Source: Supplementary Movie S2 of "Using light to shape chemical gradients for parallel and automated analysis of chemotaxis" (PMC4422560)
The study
The authors use ultraviolet light to release caged chemoattractants in 96-well plates, forming chemical gradients over living cells under agarose, and track cell speed and direction. The cells are human PLB-985 cells differentiated into a neutrophil-like state.

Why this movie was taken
To test the method with caged ATP (NPE-ATP). Three movies are side by side, labelled 10, 30 and 100 µM NPE-ATP (left to right). Bright spots are cells, marked by mCherry-histone H2B (stated for the analogous Movie S1). Orange lines are cell tracks over the preceding 6 frame-to-frame steps. Green concentric circles are drawn only when the gradient is present and join points of roughly equal attractant concentration; the gradient centre is the image centre. The clock gives min:sec relative to gradient generation (time 0), from about -8:35 to 17:36 in 50 frames, about 30 s apart. Small recharging light pulses follow every three frames. 4× objective; scale bar 100 µm.

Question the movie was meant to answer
How, if at all, do cell speed and direction of movement change with an ATP gradient, over time and between the three concentrations?

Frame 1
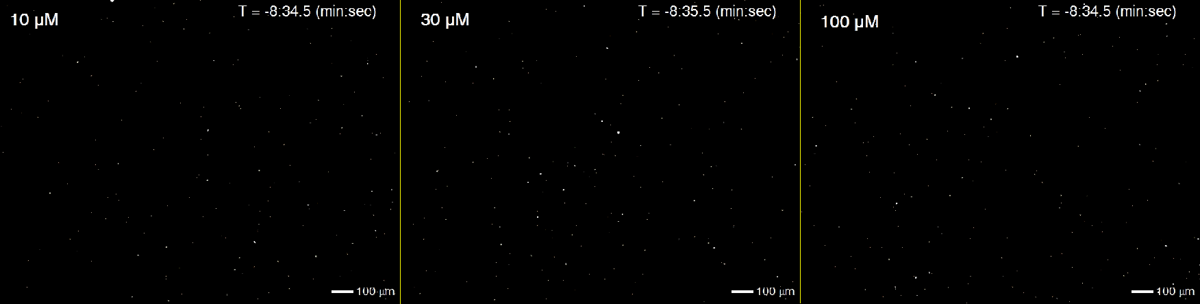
These are human PLB-985 cells differentiated into a neutrophil-like state and confined under agarose, where they can crawl by pushing out an actin-rich front and contracting a myosin-rich rear. Each spot is probably one nucleus carrying mCherry-H2B, so the movie will report where each cell body goes but not its protrusions or polarity. NPE-ATP is expected to be largely inert until ultraviolet light frees ATP. From other work, neutrophils sense extracellular ATP mainly through P2Y2, a G-protein-coupled receptor that raises calcium and can feed into actin control, while surface enzymes break ATP down toward adenosine, which has its own receptors. Whether ATP steers these cells (chemotaxis), merely makes them crawl faster (chemokinesis), or does both is debated, and the experiment separates these by tracking speed and direction at three doses.

At about 8.5 minutes before uncaging, the system is at its unstimulated baseline. Nuclei lie scattered in all three wells, with no evident gathering around the centre where the ATP peak will form, and no gradient circles are drawn. Nuclear brightness varies, probably from uneven H2B expression or focus. With no track history yet, this frame cannot say whether the cells are resting or already wandering; the coming minutes supply that reference.

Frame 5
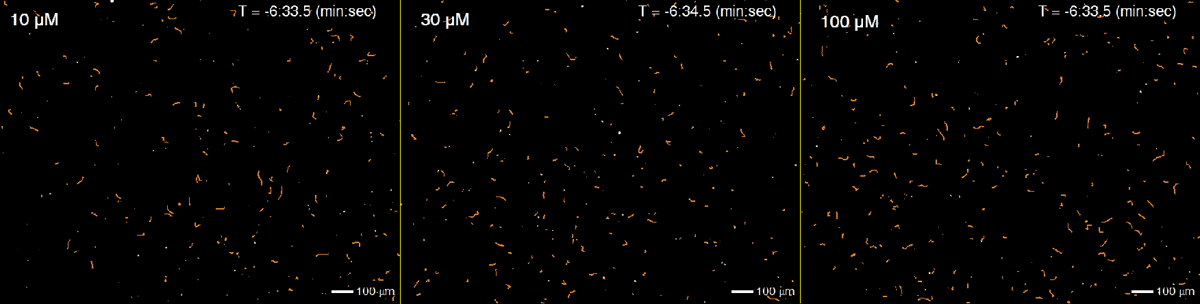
Before any gradient exists, many cells in all three wells are already crawling, which settles the question the first frame left open: this is a wandering baseline, not a resting one. Over two minutes, motile nuclei commonly travel a few tens of micrometres, while others barely move. The tracks lengthen mainly because their history is accumulating, so this is not acceleration. Many paths are straight or gently curved and some bend sharply, suggesting that each cell holds a front for a minute or so before reorienting. Probably actin feedback at the front and myosin contraction at the rear sustain this polarity without an outside cue.

Headings show no shared direction toward the centre, as expected if the ATP is still caged. The 100 µM well shows more conspicuous tracks, and the 30 µM well many short ones. These differences precede uncaging, so they probably reflect cell number or differentiation, although leaked ATP cannot be excluded. Each well is best compared with its own baseline.

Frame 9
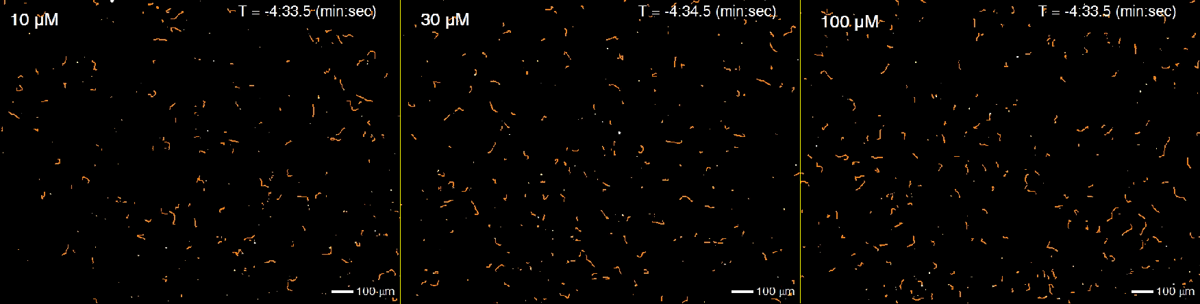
The cells keep wandering at a roughly steady pace with no shared heading. Since about -5:30 each track has covered its full six steps, so track length now reflects distance crawled over about three minutes rather than accumulating history. The most active cells cover many tens of micrometres, up to roughly 100 µm in that time, while others stay almost in place throughout, so motility is uneven within each population.

Some cells in the 100 µM well keep nearly straight courses for two minutes or more, while others curl through hooked paths or double back sharply, so the earlier estimate of a minute or so of persistence is too short for some cells. The smooth curves probably come from one front being steered gradually, and the sharp turns from that front collapsing and a new one winning elsewhere.

No well shows a drift toward its centre or an obvious change in pace, so there is no sign here that leaked ATP is guiding cells, though a uniform low level could still affect speed.

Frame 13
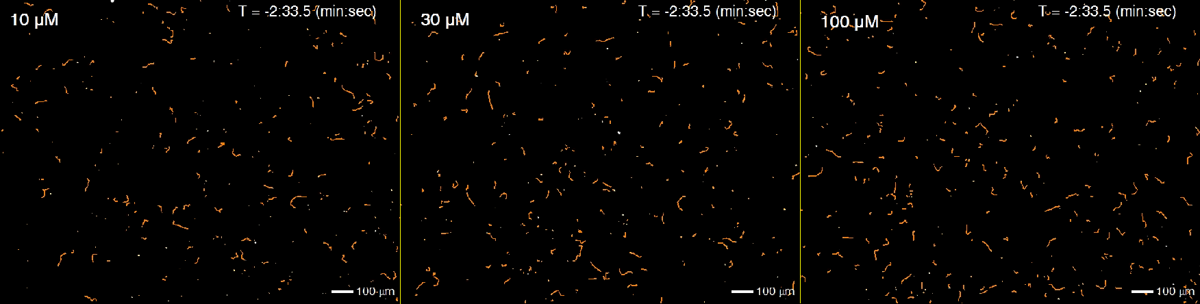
The population is still in its unstimulated steady state, but individual cells are not. They trade fast and slow phases while each well's overall activity looks unchanged. In the 100 µM well, one cell that had covered nearly 100 µm in three minutes almost stops, its track shrinking to a stub, while another that had barely advanced sets off on a long, nearly straight run. A third turns sharply and keeps going, drawing a V. So some of the unevenness noted earlier is switching within a cell rather than fixed fast and slow types, although some cells do stay put throughout.

Slowing probably follows loss of a dominant actin front, and a new run its re-establishment, perhaps from spontaneous fluctuations in Rac and PI3K signalling. Because speed fluctuates this much without a cue, an ATP effect must appear across many cells at once. Headings remain mixed in all three wells, with no evident drift toward the centre.

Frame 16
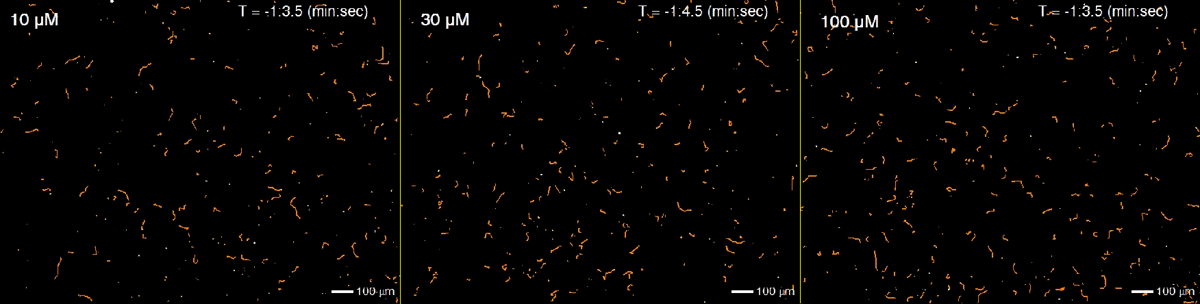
The cells are still in their uncued wandering state a minute before uncaging, and turnover between running and pausing is now visible in the 30 µM well too. There, one cell leaves a hooked path for a nearly straight run of about 50 µm, heading away from the future ATP peak. A second leaves a tight bend for a run of similar length, roughly toward it. Meanwhile a cell whose three-minute path had approached 100 µm nearly stalls, and its track shortens to a fraction of that length.

Straightening after a hook probably means that competing actin fronts have resolved into one dominant front, with myosin contraction holding the rear. Because these runs begin in nearly opposite directions, a cell moving toward the centre is not by itself evidence of attraction. Neither a well-wide change in pace nor inward drift is evident at any dose, so the baseline looks stable enough for comparison.

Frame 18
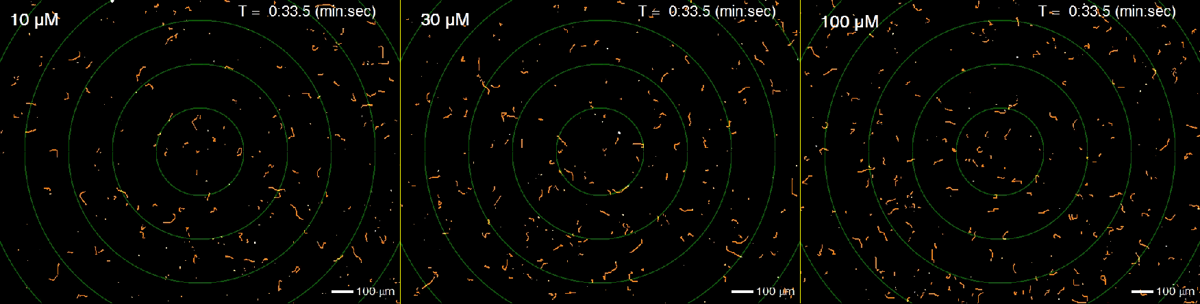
The cells have just been given their cue: ultraviolet light has freed ATP, and the newly drawn circles mark its expected falloff from each centre. Half a minute later, the populations still look like their baselines. Headings remain mixed at all three doses, even within the innermost circle, and many cells carry on along their earlier runs or hooks. The latest step spans about a minute instead of 30 seconds, so a somewhat longer step is not evidence of acceleration.

This does not mean the cells are insensitive. Most of each track was laid down before uncaging, and nuclei report a turn only after the cell body follows its front. In other neutrophil work, P2Y2 signalling raises calcium within seconds, whereas redirecting actin and myosin takes longer. Probably receptors are already engaged here, with ATP still spreading and surface enzymes beginning to degrade it. The next few minutes should distinguish faster crawling from inward turning.

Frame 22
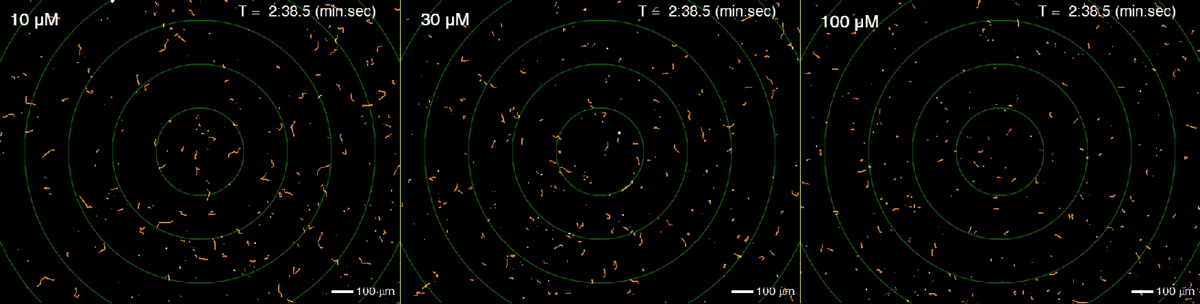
ATP release has made the cells stall within about a minute rather than speed up or turn inward. At 100 µM, the distance newly crawled per 30 seconds falls to about a sixth of baseline by 1:02 and a tenth by 1:32, from the innermost circle to the outer ones; the hooks and runs still drawn are mostly history from before uncaging, now expiring. At 30 µM the stall is just as abrupt but shallower and brief: movement drops to a little over a third of baseline at 1:02 and 1:32, then rebounds to about 70% by 2:08 to 2:38. At 10 µM the pace does not change. My earlier choice between faster crawling and inward turning left out this outcome.

So fast a stop fits a calcium rise that disrupts the single actin front. In zebrafish, a calcium ionophore made migrating neutrophils flux calcium and then arrest (PMC7372224). The rebound at 30 µM probably means that calcium falls or receptors desensitize while some ATP remains. Nuclei alone cannot show whether cells round up or spread. If light exposure was equal, light alone fits poorly with this dose dependence, but uncaging by-products would also increase with dose. No population-wide inward heading is evident.

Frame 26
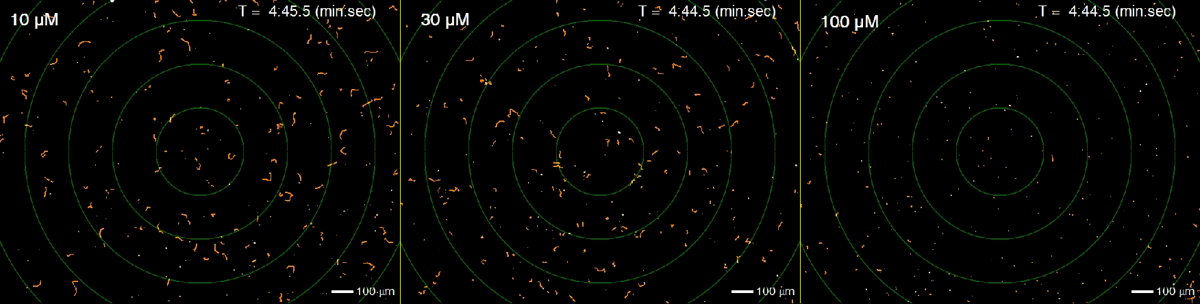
At 100 µM the arrest holds rather than deepens. New movement has stayed near a tenth of baseline since about 1:30; most tracks vanish only now, by about 3:45, because their last steps from before uncaging have expired. The exceptions are cells beyond the fourth circle, chiefly in the corners of the field, which still crawl at roughly a quarter of their former pace. ATP should be lowest there, so the arrest probably weakens with dose across the gradient as well as between wells. The nuclei remain in place, so cells have not detached, though nuclei alone cannot separate reversible arrest from injury. These cells crawled in caged ATP beforehand, so uncaging products, most simply ATP, are the likely cause. Repeated recharging pulses probably help sustain it.

The 30 µM cells crawl at about two thirds to three quarters of baseline on short, bent paths, so their brief stall was reversible but recovery is incomplete. At 10 µM, several cells inside the innermost circle shorten their tracks, and one curls into a tight hook, while many farther out keep travelling. That could reflect higher local ATP, but pauses also occurred at baseline. Headings still show no clear inward bias.

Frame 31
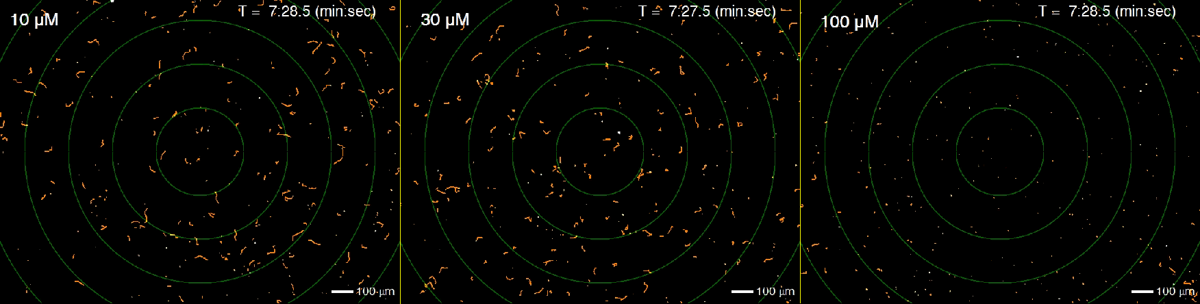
The 30 µM cells have now regained their pace: new movement climbs from about 70% of baseline at 4:45 to near 100% by 7:00, while the gradient is still being recharged. Their stall was therefore adaptation-limited rather than injury, probably through receptor desensitization, calcium clearance or ATP breakdown. Regained crawling is not guided crawling, as paths still turn often without a shared heading.

At 100 µM the same escape has not occurred. Nuclei stay put out to the outer circles at about a tenth of baseline movement, with real crawling only beyond the fourth circle. In other neutrophil work, a single calcium spike usually fades within a few minutes, so arrest this long fits renewed ATP, sustained calcium entry, cAMP signalling from adenosine receptors, or injury better than one brief spike.

At 10 µM, overall pace remains at baseline. The cell that hooked inside the innermost circle straightened into a short run, then nearly paused, so its hook was not lasting suppression. Others turn or run between the outer circles, with no shared heading inward or outward.

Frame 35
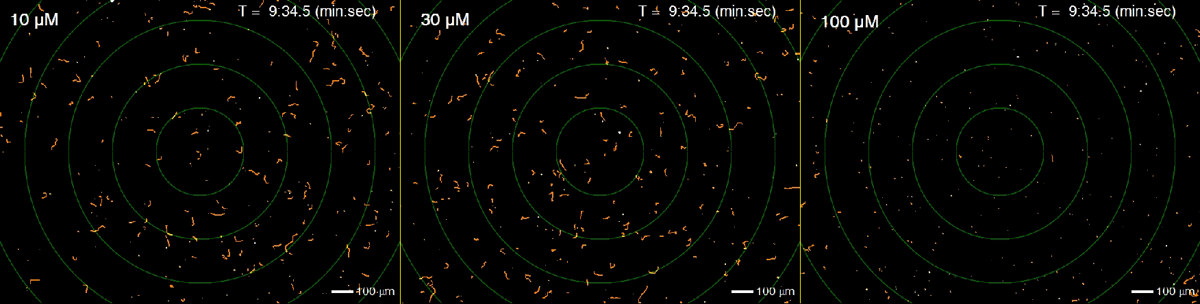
At 100 µM the arrest is unchanged. From the innermost circle to the fourth, cells crawl at well under a tenth of baseline, and the short line reappearing just outside the innermost circle arises in one step between two spots that stay still, so it is probably a tracking jump and not a cell rebuilding a front. Real crawling persists only beyond the fourth circle, at about a third of its former pace. This is no recovery, and it keeps inhibition and injury both possible for the stalled cells.

At 10 µM, cells remain motile but take conflicting directions in the same part of the gradient. Just outside the innermost circle, one moves roughly 50 µm inward while a close neighbour heads outward. Another makes a mainly tangential run, and a cell that had left the circle outward slows to a stub. Their fronts therefore seem to be set by internal dynamics more than by ATP direction. The 30 µM cells hold the baseline pace they regained, on short, bent paths with no shared heading, so adaptation there is sustained.

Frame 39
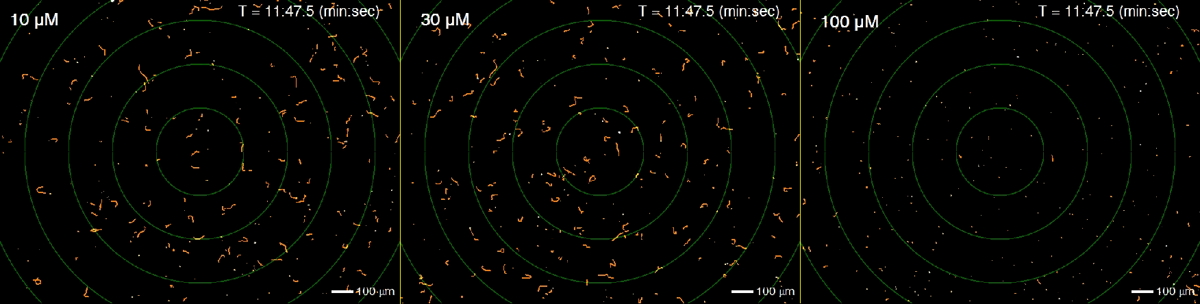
The system holds its dose-dependent state. At 100 µM most nuclei stay fixed, and the few cells still crawling lie beyond the fourth circle, without spreading inward. Either the arresting signal is still being renewed, or these cells remain unable to polarize, so reversible arrest and injury stay unresolved.

At 30 µM, motility machinery works at full baseline pace even inside the innermost circle, where ATP should be highest, but direction changes often. One cell there curls into a loop, another makes a run of roughly 50 µm mainly across the gradient, and a third heads outward to the circle and then bends. Farther out, some paths lengthen while others shrink, so faster crawling is not general. Probably fronts form but compete or drift, with ATP giving little directional bias.

At 10 µM, a few cells near the centre that had been almost stationary now make short, curved paths, so peak ATP at this dose does not prevent movement. Headings remain mixed.

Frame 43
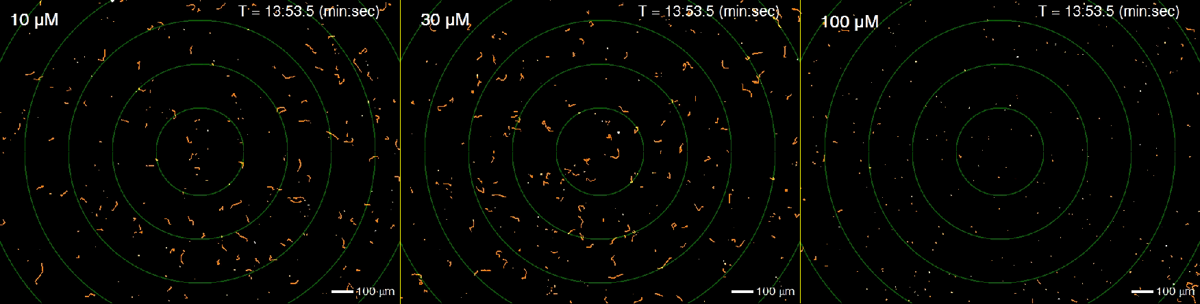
At 30 µM the cells keep their motility but not a fixed heading, and this interval shows cell paths turning rather than stopping. Inside the innermost circle, the cell that had been running across the gradient bends sharply, leaving a J-shaped track. The looping cell opens into a short, curved path, while a nearby cell stays in a tight knot. Farther out, one cell leaves a hook for a run of roughly 50 µm mostly inward, but others move tangentially or keep bending. This local variety fits spontaneously shifting fronts better than strong shared steering by ATP.

At 10 µM, short, curved paths persist near the peak; farther out, one loop has opened into a longer path, with headings still mixed.

At 100 µM, the arrest holds out to the fourth circle, and the crawling cells in the outermost corners keep about a third of their baseline pace without spreading inward. Lasting inhibition and injury remain possible for the stalled cells.

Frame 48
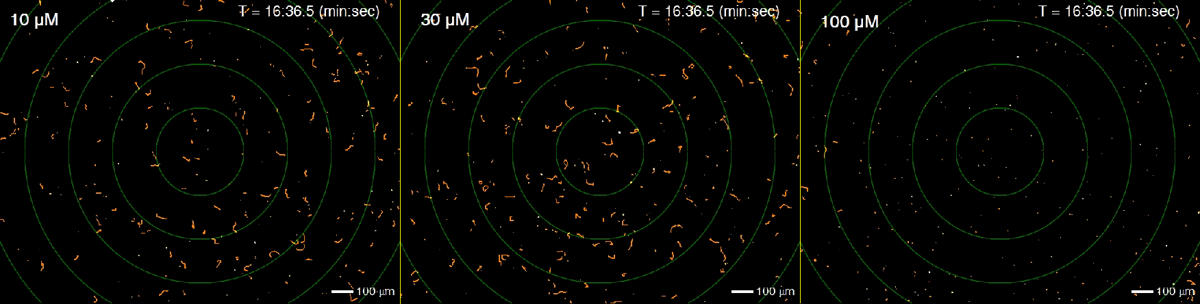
The cells end this stretch as they began it: crawling at 10 and 30 µM, arrested at 100 µM. At 10 µM, the balance between running and pausing is still shifting cell by cell. Between the second and third circles, one run of about 60 µm shrinks to a stub and disappears by about 16 minutes. Meanwhile a nearly stationary cell at the second circle sets off on a path of roughly 40 µm, mostly inward. Near the third circle, close neighbours lay down curved paths with conflicting orientations, so one inward run is not attraction. Fronts are probably still lost and rebuilt spontaneously, as at baseline.

At 30 µM, bent paths persist even near the peak. In both wells since about 10:40, net inward progress is only about a tenth of the distance crawled or less. That exceeds the slight outward lean before uncaging but lies close to chance, so any steering by ATP is faint. At 100 µM, nuclei remain fixed except in the outermost corners, with no recovery more than 16 minutes after uncaging. The lasting effect is dose-dependent suppression of movement, and nuclei alone cannot tell inhibition from injury.

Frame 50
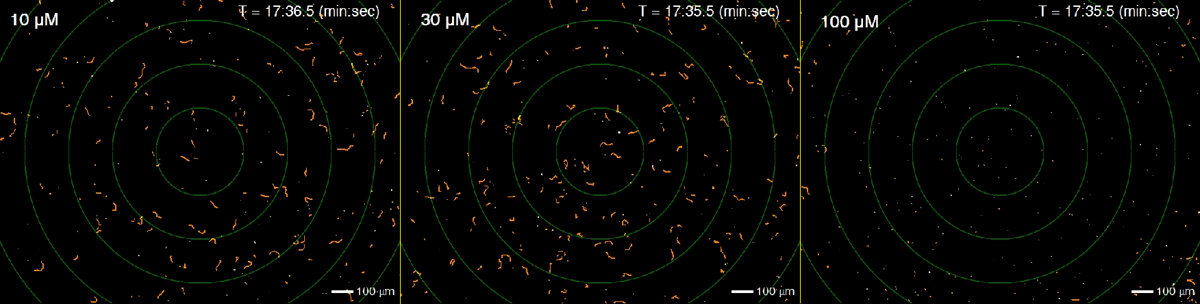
The cells finish in the same dose-dependent state, with crawling persisting at 10 and 30 µM and arrest at 100 µM, and with no late switch to shared guidance. At 10 µM, a cell between the third and fourth circles moves its nucleus roughly 35 µm in a minute, almost directly toward the ATP peak, and another near the third circle bends inward. At 30 µM, however, a cell in the equivalent zone makes a similarly steady run outward. Such opposing headings fit self-sustained polarity, probably actin feedback at the front and myosin at the rear, with at most a faint lean toward ATP across the population.

At 100 µM, nuclei stay fixed out to the fourth circle, while cells in the outermost corners still crawl at about a third of baseline. The high dose has therefore suppressed locomotion from the first minute after uncaging onward, probably through sustained receptor signalling or injury. Without washout or a viability marker, these cannot be separated. The 30 µM cells stalled in that same minute and yet crawl normally now, so at that dose the block was reversible. Across the movie, ATP changes speed far more clearly than direction.

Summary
Neutrophil-like PLB-985 cells crawl by sustaining one actin-rich front, probably opposed by myosin contraction at the rear. Their H2B-marked nuclei report where each cell body goes, but not its fronts. From about -8:30 to time 0, cells in all three wells wandered without shared headings. Individual cells alternated between runs, turns and pauses, and some stayed put.

Uncaging at time 0 left headings mixed at 0:33. Between 0:33 and 1:02, new movement at 100 µM collapsed to about a sixth of baseline, then stayed near a tenth to 17:36; the drawn tracks took until 3:45 to vanish only because they carry earlier steps. Cells beyond the fourth circle kept roughly a quarter to a third of their pace. At 30 µM, cells stalled in the same minute, to a little over a third of baseline, rebounded to about 70% by 2:08 to 2:38, and regained baseline by about 7:00. At 10 µM, overall pace did not change. ATP receptor signalling probably disrupts polarity, briefly at 30 µM and lastingly at 100 µM, though toxicity or uncaging by-products could also stop cells at the high dose.

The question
The movie answers this well for speed and weakly for direction. For speed, the response is dose-dependent: no overall change at 10 µM, a sharp, transient stall at 30 µM, and immediate, lasting arrest at 100 µM. Compare new steps rather than whole tracks at -2:33, 1:02, 7:28 and 17:36. No dose shows lasting general acceleration.

For direction, opposing runs at 9:34 and 17:36 show no strong shared heading. Net progress toward the centre, as a fraction of distance crawled, goes from about -0.10 before uncaging to 0.09 after about 10:40 at 10 µM, and from -0.06 to 0.07 at 30 µM, where chance gives about ±0.04. At 10 µM the shift is not clearly centred on the ATP peak. The same measure reaches 0.3 to 0.45 in the paper's fMLF movie, so ATP is at best a weak guide here. The authors' legend describes transient chemotaxis at 10 and 30 µM; no early inward phase rises above the noise in these wells. Direction cannot be judged at 100 µM because the cells barely move. In the fMLF movie, made by analogous uncaging, cells crawl faster after the gradient forms, so light exposure is unlikely to stop cells by itself if the exposures match. With one well per dose and a different cage there, attributing the arrest to ATP still needs controls.

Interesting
First, 30 µM and 100 µM stop cells within the same minute, but only the 30 µM cells escape. This could mean adaptation that a higher dose overwhelms, or a second receptor with lower affinity; I am confident of the pattern, not the cause. In zebrafish, a calcium ionophore arrests migrating neutrophils (PMC7372224), so a calcium reporter at both doses would test whether the calcium signal is brief in one and sustained in the other. P2Y2 blockade, apyrase, and an inert molecule released from the same NPE cage would help separate ATP from by-products.

Second, arrested nuclei remain in place for over 16 minutes without general recovery, while cells beyond the fourth circle keep crawling slowly. The residual crawling fits a dose effect within one well. The arrest could be sustained inhibition, perhaps through adenosine and cAMP, or injury, and I cannot choose between them. Washout, a viability dye, and adenosine-receptor blockers would help.

Third, before any cue, single cells switch between near-stalling and long runs. Spontaneous loss and rebuilding of fronts is a likely cause, with moderate confidence; released endogenous ATP might also contribute. Imaging Rac activity and nuclei together, with and without apyrase, would test whether front loss precedes each pause.

